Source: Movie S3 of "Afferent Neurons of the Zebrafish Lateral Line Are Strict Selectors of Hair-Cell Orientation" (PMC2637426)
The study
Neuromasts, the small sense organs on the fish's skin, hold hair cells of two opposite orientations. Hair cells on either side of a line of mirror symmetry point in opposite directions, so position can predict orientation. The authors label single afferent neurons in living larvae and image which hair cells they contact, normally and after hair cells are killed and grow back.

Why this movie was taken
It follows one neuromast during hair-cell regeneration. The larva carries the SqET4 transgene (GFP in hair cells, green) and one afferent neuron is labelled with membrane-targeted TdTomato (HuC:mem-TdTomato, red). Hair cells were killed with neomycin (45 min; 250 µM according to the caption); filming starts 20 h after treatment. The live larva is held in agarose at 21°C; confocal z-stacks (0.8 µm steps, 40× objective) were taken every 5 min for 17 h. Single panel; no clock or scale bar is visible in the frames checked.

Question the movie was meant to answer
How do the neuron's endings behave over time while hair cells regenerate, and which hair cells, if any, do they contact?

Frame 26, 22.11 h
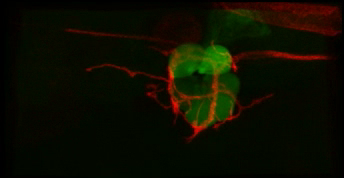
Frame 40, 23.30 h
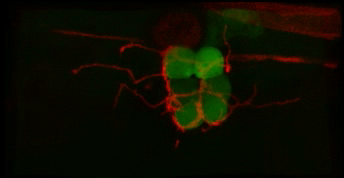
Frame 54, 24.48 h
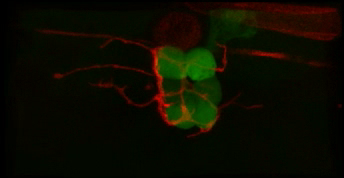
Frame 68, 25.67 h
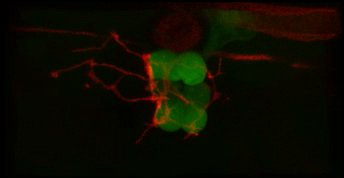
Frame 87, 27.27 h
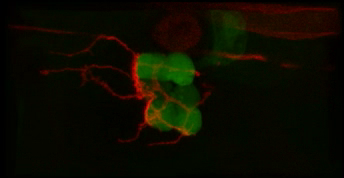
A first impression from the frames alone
Arbor coverage becomes one-sided across three rows of cells that look matched in GFP. Seen: at about 22 h neurite lies over both columns. By about 24.5 h it has thinned over the brightest cell and the far dim cell, and at 37 h most of it is on the bundle-side column. The six cells form three rows across a midline, and cells in a row tend to have similar GFP (bright, dim, young), although the two bright cells differed at first. Known: regenerating hair cells often arise as oppositely oriented sisters, and afferents mostly serve one orientation. Inference: if each row is a sister pair, the neuron favours the same side in pairs of different age, so age or GFP level cannot be the cue. Orientation, nearness to the bundle and organ tilt remain possible. The farther young cell keeps some strands, so the choice is incomplete.

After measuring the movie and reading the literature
Nerve ending settles on one hair-cell column
As hair cells regrow in one sense organ, a nerve cell's branches become concentrated on one of two cell columns, clearly in two of three rows and uncertainly in the third; the source paper already reports this choice, and slow tilting of the organ exaggerates it late in the movie.

The question is whether one afferent neuron, whose branches at first lie over both columns of regenerating hair cells, comes to favour one column in all three rows. Three tests would settle the cause: bundle staining here, lineage, and 3D contact distances. None can be run on this movie.

What is seen is a bias in one neuromast. The left share of neurite length rises from 0.56 to 0.68 between about 22 and 25.5 h and then stays near 0.7. The middle row is unambiguous: with fixed discs the right cell is redder in at least 13 of 15 early frames, and the left cell in 142 of 142 late frames whichever mask is used. The top row is left-biased late in 134-142 of 142 frames, though discs suggest that it leaned left from the start, and its skeleton lengths are equal at frames 91-112. The bottom row is uncertain: 139 of 142 frames with whole-cell masks but only 73-113 with discs, which reverse around frame 140. So 'three rows' is better stated as two robust rows and one uncertain. Left-column red holds while right-column red falls, so bleaching is not the cause.

The organ also tilts. The top-right apex moves from 0.52 to 0.88 of its row width, swinging the cell bases and nerve plexus left. In Movie S4, viewpoint alone moves the left share between 0.60 and 0.81, so the last frames are exaggerated. I tested whether tilt explains everything. An S4 view with a tilt like early S3 gives ratios 0.75/0.57/0.49, against 1.05/0.86/0.94 in S3 frames 27-33. All three rows are more one-sided later at similar tilt, so a real change remains. After about frame 60 little further change is needed.

The first reader's inference is only partly supported. The favoured column is not the bundle side. GFP within rows was poorly matched early (1.88 and 1.59 in two of three rows). Sister pairing is assumed. The case against age rests mainly on the top row staying biased at equal GFP.

The source paper already shows the core finding. Figure 7 is this neuromast, with the polarity axis between the columns and arrowheads on three left-hand cells; Figures 3 and 6 provide stained cases; the text describes transient exploration and stabilisation on one orientation. Later work gives an Emx2-based cue (PMC6067750) and a wiring map ordered by age and sibling pair (PMC5997450). What is left is a time course and a caution about tilt in one organ. Novelty is low.

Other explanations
1. Tilt or projection alone, about 10%. For: view alone moves S4's left share from 0.60 to 0.81 and its top-row ratio from 0.35 to 0.75. At the tilt of S3 frames 54-164 (apex 0.64-0.68), S4 views 13-15 give 0.50/0.20-0.24/0.50, close to S3's 0.45/0.40/0.68 at 55-61, so little further change after frame 60 is needed; the later top-row fall to 0.22 is probably tilt. Against: the tilt-matched early comparison, 3 of 3 rows.
2. A pole preference of the arbor that predates regeneration, about 30% as a contributor (not exclusive of the main account). The paper notes such an asymmetry. Small discs already favour the left in the top row early. This movie cannot separate position from orientation.
3. Bleaching or focus loss, about 1%: left-column red is steady while right-column red falls.
4. Nearness to bundles, under 3%: apices are at the midline or nearer the disfavoured column.
5. Axon entry side, under 5%: the bright nerve segment approaches from the unfavoured side, but a fibre also runs on the left and the branch point is unresolved.
6. Age or GFP, about 5%. Against: the top row stays biased when its GFP is equal (1.03), and the same side is favoured in the dim row. Weak because only 2 of 3 rows are robust and GFP is an indirect measure of age.

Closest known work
PMC2637426 (opened): same neuromast and same conclusion. Left as new: only a coverage time course and a tilt control in n = 1.
PMC6067750 (opened, passages): singly marked afferents in development and axon regrowth; selectivity follows Emx2 identity rather than global orientation, and siblings get different identities. Same kind of choice; it supplies the cue, which is untested here.
PMC5997450 (opened, passages): EM connectome ordered by hair-cell age and sibling pair; terminals are highly specific to one directional class, and not mainly through spatial segregation. Bears on the age argument.
PMC5935481 (abstract only): afferents innervate either Emx2-positive or Emx2-negative cells.
Nagiel 2008 was not found by search; known only through the source paper's discussion.

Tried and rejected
Full 3D reconstruction from the S4 animation was dropped: uneven rotation and apparent perspective make distances untrustworthy. The round red cell as a tilt landmark failed because neurites contaminated its peak; apex position was used instead. Fixed discs supported the middle and top rows late, but not a lasting bottom-row bias or an initially balanced top row. Hand-placed seeds and approximate borders (dim row; top pair late) limit per-cell values. Frames 1-15 are left out of ratio claims because red was very bright (saturated at frame 1). S4 matches S3 frame 183 best (r = 0.95), not the last frame named in the caption (r = 0.88). The S4 apex used for tilt matching is one peak picked from several candidates.

